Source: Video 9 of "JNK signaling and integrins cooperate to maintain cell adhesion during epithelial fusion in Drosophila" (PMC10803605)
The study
The authors film living Drosophila embryos during dorsal closure, when the lateral epidermis on each side normally moves over the amnioserosa to meet at the dorsal midline. They test how JNK signalling and integrins relate in this process.

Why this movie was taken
It follows JNK activity in a mys1 mutant, a zygotic null for the integrin beta subunit Myospheroid. Pnr-Gal4 drives the JNK-KTR sensor (fused to the green protein Clover) in the dorsal epidermis: nuclear signal means inactive JNK, cytoplasmic signal means active JNK. Ubi-LifeAct-YFP labels actin and highlights the amnioserosa and the leading edge of the epidermis. One panel, dorsal view, confocal time-lapse; anterior is left in the matching figure. Fire colours show intensity (white highest, dark blue lowest), with sensor and LifeAct in the same colour scale. The clock runs from 00:00 to 10:19, apparently hours:minutes (units not printed), over 60 frames. Scale bar 30 µm.

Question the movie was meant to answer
Where is the JNK sensor within epidermal cells of an embryo lacking this integrin subunit, and does its location or the tissue change over time?

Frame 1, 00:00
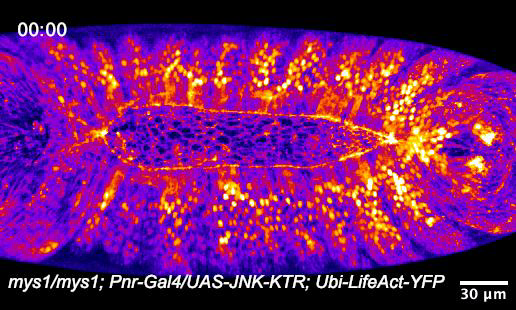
The embryo is partway through dorsal closure, with two epidermal sheets still separated by an eye-shaped field of amnioserosa about 180 µm long and 35-40 µm wide. In normal embryos, amnioserosa contraction, an actin cable in the leading-edge cells and zippering at the two corners (canthi) together bring the sheets to the midline. JNK is active in the leading-edge cells, where it switches on genes such as *dpp* and supports cell elongation. Integrins containing Myospheroid anchor cells to matrix and help hold amnioserosa and epidermis together, so this mutant tests whether JNK activity and tissue integrity survive without zygotic integrin; maternal protein may still persist.

At this point the tissues still look joined. LifeAct marks a nearly continuous actin-rich border meeting at both canthi, and the amnioserosa retains its network of cell outlines. Cells beside the border are stretched toward the midline, and several are filled with diffuse sensor, as expected if JNK is active there. Several rows farther back, the sensor gathers into compact, nucleus-sized spots, indicating low JNK activity. Expression is patchy, and LifeAct shares the intensity scale, so the position of signal within each cell tells us more than brightness. The JNK pattern therefore resembles normal closure, but the shape of the opening may not: in the study's control embryo, an opening this wide is only about 100 µm long. Zippering at the canthi may already lag behind narrowing, though this compares single embryos.

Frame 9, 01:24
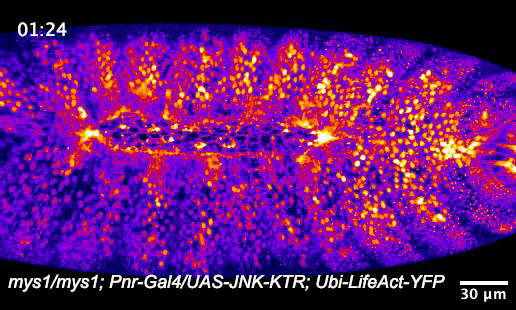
Closure progresses, but the tissues being pulled together are losing their order. The exposed amnioserosa shrinks from about 180 by 40 µm to 145 by 23 µm. Most of the narrowing occurs in the first half hour and then nearly stalls, while shortening continues as the posterior canthus advances, consistent with zippering. The study's control embryo goes from a similar width to fully closed in about this time, so closure here is falling behind. Epidermis with mostly nuclear sensor now fills the region behind the posterior canthus, so JNK appears low there. In normal embryos JNK falls after the sheets meet, but some of these cells may have been low already.

From about 00:21-00:31, amnioserosa cells develop actin-rich clumps, probably from contraction, extrusion or death. The once smooth leading edge becomes broken and wavy, especially on one flank. This suggests uneven tension or weakened attachment, although no clear tear is visible. Near the anterior canthus, a long streak of diffuse sensor shortens and breaks into compact spots, suggesting that JNK activity falls there, though changing cell shape or focus could contribute.

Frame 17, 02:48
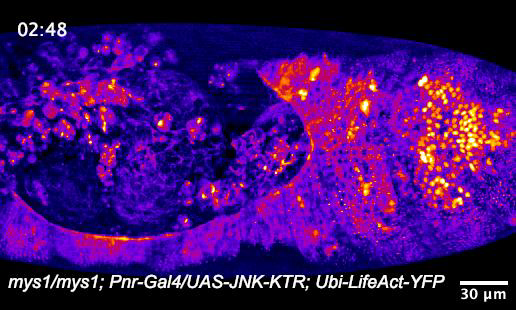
Dorsal closure fails as the amnioserosa separates from the epidermis, consistent with integrin-deficient attachment giving way under tension. A small gap opens at one flank near the anterior canthus by 01:34 and is large by 01:55. At 02:16 a second gap appears farther back along that flank and the opposite flank starts to part; that gap is obvious by 02:27, and both pointed canthi are lost by 02:37. By 02:48 the amnioserosa is reduced to fragments and clumps over exposed interior, where rounded cells, possibly hemocytes or detached amnioserosa cells, appear. The freed epidermis recoils laterally, yet keeps a smooth, actin-rich margin, so the cable outlasts its attachment.

JNK appears to switch on across a wide field as the tissue begins to tear. Nuclear sensor gives way to diffuse signal on both flanks between about 01:45 and 02:06, including the flank whose margin is still attached, and the pattern later spreads behind the former posterior canthus while a patch farther back stays nuclear. Because the attached flank changes too, a cell need not lose its own attachment first; a spreading wound signal or tissue-wide loss of tension could trigger this. Focus changes may contribute, and the order cannot establish cause.

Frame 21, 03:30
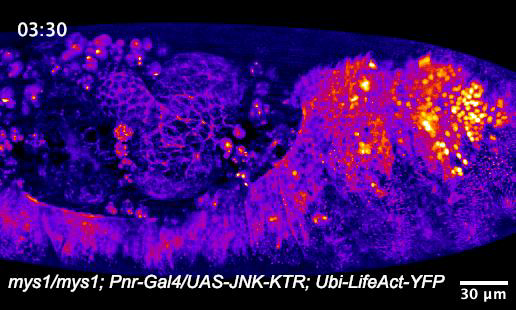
Separation is now complete: the torn amnioserosa breaks up and the epidermis pulls back, leaving internal organs exposed. The amnioserosa remnant in front of the posterior epidermis falls apart into scattered rounded cells by about 03:19. Lobes with polygonal actin outlines, probably midgut, come clearly into view. The granular, rounded clusters beside them could be dying amnioserosa cells or hemocytes full of debris.

The detached epidermal point on one flank retracts about 20 µm posteriorly, fastest at first, as expected when tension is released. The opposite margin shifts about 13 µm toward the midline, but the posterior tissue shifts the same way, so rolling or twisting is likelier than renewed closure. Its actin cable persists anteriorly but becomes patchy behind.

The posterior patch of nuclear sensor shrinks from its wound-facing side, where signal turns diffuse from about 03:09. JNK activation is probably spreading posteriorly, although crowding or refocusing of cells could blur nuclei; the rearmost cells stay nuclear.

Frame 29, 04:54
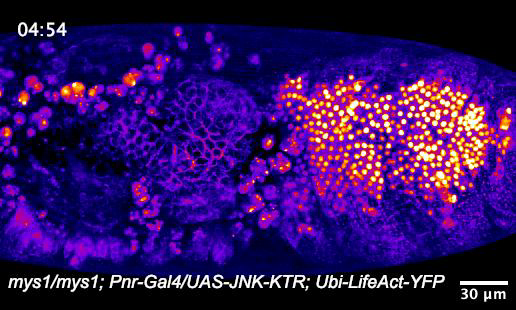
JNK activity falls across the posterior dorsal epidermis, so the activation that followed tearing was transient here. The sensor regains nuclear localisation first in the rear segment-like block, where nuclei begin to reappear at about 03:40 and are plain by 03:51. The block in front follows from 04:01-04:12, starting on the flank that tore first; the other half of that block stays diffuse until about 04:22 and catches up by 04:43. By 04:54 more than 200 evenly spaced nuclei fill both blocks almost to the wound. This ordered return, from rear to front and then from one flank to the other, argues against a single refocusing event, although the epidermis also shifts sideways, and relaxing, less bunched cells may make nuclei easier to resolve. Negative feedback through the phosphatase Puckered, or loss of the mechanical or wound stimulus, could explain the fall; neither is measured.

Recovery of low JNK does not restore closure. The long flank keeps mostly diffuse sensor while visible, then its smooth actin margin breaks up between 04:22 and 04:54 as the epidermis withdraws or rolls out of view. Midgut remains exposed, and rounded cells, possibly hemocytes or amnioserosa debris, collect along the wound.

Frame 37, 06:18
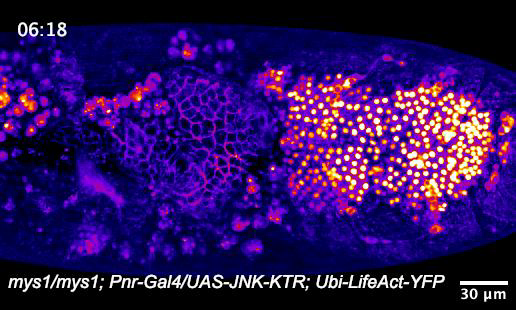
The posterior epidermis settles into a stable state of low JNK activity although closure has failed. Nuclear sensor persists throughout both segment-like blocks, and the nuclear pattern extends another 10-15 µm toward the wound, so cells at the torn front now show distinct nuclei too. Those nearest the wound remain dimmer, particularly on one flank; either they are recovering last or flattening of the sheet is bringing them into focus. The whole posterior sheet also sways about 14 µm sideways by 05:25 and then largely back, probably as the embryo or its organs roll. An open wound is therefore not enough to sustain JNK activity here, though the cause of shutdown remains unmeasured.

The anterior flank contributes no closing sheet: its last strip disappears by about 05:15, leaving a small, fading patch. Inside that patch, diffuse signal breaks into compact, nucleus-sized spots from about 05:15, spaced about 4 µm apart like posterior nuclei. JNK therefore probably falls in this detached tissue too, although the spots are dim. The exposed midgut's polygonal cell outlines become clearer and look larger, through stretching or a change in focus. A wedge-shaped internal structure farther forward, possibly foregut or muscle and only faint before, brightens from about 05:25. Some rounded cells drift anteriorly while those beside the posterior wound thin out, either migrating or being carried by organ movement.

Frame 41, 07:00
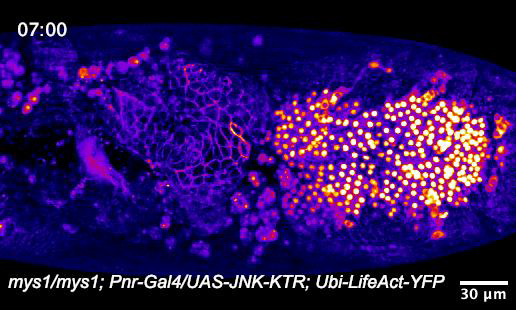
Low JNK activity now looks like the lasting state of the posterior epidermis. The sensor stays in compact nuclei throughout both blocks, right up to the torn front on one flank, with no new wave of cytoplasmic signal. On the other flank, nuclei near the wound stay dim and blurred, so slower recovery there cannot be told from the sheet curving out of focus.

The front advances about 5-8 µm, but structures behind and beside it shift anteriorly too, while one lateral edge moves inward and the other outward. The whole sheet is probably being carried or rolled, not resuming closure. A sensor-bearing clump at its front corner fades by about 06:39, through detachment or loss of focus.

In the exposed midgut, one or two neighbouring cells gain strong cortical actin from about 06:28, possibly contracting or being squeezed. Rounded cells thin out anteriorly and become more prominent between midgut and epidermis on one flank; migration and passive transport both remain possible.

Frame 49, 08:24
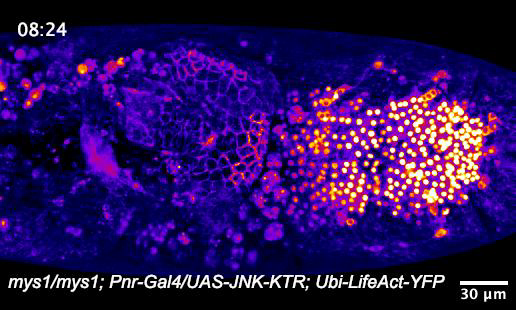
The exposed midgut probably builds up contractile tension at its posterior edge while low JNK activity persists in most of the epidermis. Strong cortical actin spreads from the one or two cells seen earlier to a band of a dozen or so by about 07:52-08:13, mainly on one flank. This makes a lone extruding or dying cell less likely, favouring a regional response to contraction or compression, although a tilting gut surface could also sharpen the outlines. An actin clump also forms within the gut by 08:13. The gut's rear margin shifts about 10 µm posteriorly, and the wedge-shaped structure moves the same way, suggesting organ displacement.

The sensor stays nuclear through the rear block and much of the front one. From about 07:52, nuclei nearest the wound dim on the flank that was sharp at 07:00, without clear cytoplasmic filling. That edge is probably dipping out of focus, though cell loss or local JNK reactivation remains possible. Rounded cells with bright inclusions collect between gut and epidermis, perhaps hemocytes carrying debris.

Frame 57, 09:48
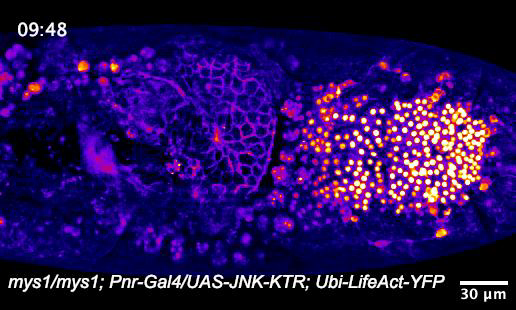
The exposed midgut appears to shift its contractile focus from its posterior edge to a point within the sheet, while the epidermis stays in its low-JNK state. The strong cortical actin in the posterior band drops sharply by about 08:45 and is mostly gone by 09:37, so the tension build-up proposed in the last note was transient, or partly reflected a tilted surface. The gut's rear border is now a smoother, continuous actin line. Meanwhile the internal actin clump persists, and by 09:37-09:48 neighbouring cell outlines converge on it like spokes. That geometry suggests local pulling, perhaps cell extrusion, closure of a small hole or the start of a gut fold; a surface puckering through the focal plane could look similar. Long actin-rich strands also sharpen at the gut's anterior side, possibly muscle or folded tissue.

The sensor remains nuclear in both epidermal blocks, and no cytoplasmic wave follows these gut changes. Nuclei nearest the wound stay dim, leaving their JNK state uncertain. Rounded cells shift and regroup between gut and epidermis without closing the gap.

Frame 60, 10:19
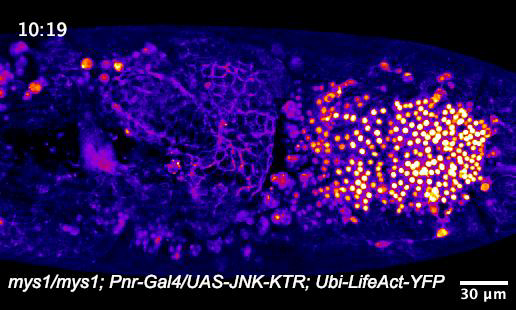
The exposed midgut relaxes or refolds around its contractile focus, while the epidermis ends the movie open but with low JNK activity. The actin clump weakens from 09:58 while its spoke-like outlines are still clear, and by 10:19 these have given way to a fainter linear streak and distorted, partly overlapping cell borders. The convergence described last was therefore short-lived. A gut fold deepening or shifting probably explains it best, since another long actin-rich strand also sharpens farther forward. Completed extrusion or a surface slipping out of focus could look similar. The gut's rear border barely moves, and rounded cells, possibly hemocytes, rearrange in the gap without bridging it.

The sensor stays in compact nuclei throughout both posterior blocks, with cells nearest the wound still too dim to judge. Across the movie, JNK activity rose around tearing and then fell for hours without closure. Loss of zygotic Myospheroid thus does not prevent apparent JNK activation or shutdown here, although attachment fails. The study's control embryo closes with no comparable field-wide diffuse phase, so the wave probably belongs to the tearing mutant tissue; one embryo of each kind cannot separate integrin loss from tearing.

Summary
Dorsal closure normally combines amnioserosa contraction, leading-edge actin cables and zippering, with integrins helping to hold the tissues together. Here closure starts, then fails mechanically. At 00:00 amnioserosa and epidermis look joined, with a nearly continuous actin border. By 01:24 the opening has narrowed and shortened, but amnioserosa cells carry actin clumps and the border is uneven; the study's control embryo closes fully from a similar width in that time. Gaps open along one flank from about 01:34 and along the other from 02:16. By 02:48 the amnioserosa is in fragments and the epidermis has recoiled, as expected if weakened attachments yield to tension.

The JNK sensor turns diffuse on both flanks between about 01:45 and 02:06, one of them still attached, then spreads posteriorly until about 03:19. From about 03:40 it returns to nuclei, rearmost block first, and it stays nuclear through 10:19, so JNK activity falls although the wound remains open. The exposed organ, probably midgut, shows temporary cortical actin enrichment (06:28-09:37) and a short-lived convergence of cell outlines (about 09:48). Rounded cells, possibly hemocytes or amnioserosa debris, gather without bridging the gap.

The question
The movie answers this in large part. Sensor location and tissue both change. At 00:00 several leading-edge cells hold diffuse sensor, indicating active JNK, while rows behind hold it in nuclei. At 02:48 sensor is diffuse in most epidermis beside the wound but nuclear in a posterior patch. At 06:18, 08:24 and 10:19 it is clearly nuclear in most visible posterior epidermis, indicating low JNK activity, and a small anterior remnant probably turns nuclear from about 05:15 before fading. Apparent JNK activation and shutdown can therefore occur without zygotic Myospheroid. The study's control embryo shows no comparable field-wide diffuse phase, although its pinched flanks look streaky near final closure, so bunching can mimic part of the pattern. Focus also limits the 02:48 reading, and cells nearest the wound stay uncertain. With one embryo of each kind and possible maternal integrin, the effect of the mutation cannot be separated from that of tearing.

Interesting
First, JNK activity apparently rises on both flanks while only one has visibly torn, then falls in order from the rear despite an open wound. A spreading signal or tissue-wide tension change could start it, and negative feedback through Puckered or lost tension could end it. I am moderately confident in the pattern, not the cause. Laser-cutting the attachment in controls, with a nuclear marker for sensor ratios and *puckered* loss, would test this.

Second, one detached epidermal margin keeps a smooth actin line at 02:48, breaking up only between 04:22 and 04:54. The cable may not need amnioserosa attachment for short-term maintenance. I am fairly confident it persists, less so that it bears tension; laser ablation with labelled myosin would measure recoil.

Third, the probable midgut forms a posterior band of strong cortical actin by 08:13, then a convergence point near 09:48. This could reflect contraction or folding after lost confinement. Confidence is low, because tilt could mimic it. Volumetric imaging with gut and myosin markers, compared with intact siblings, would decide.

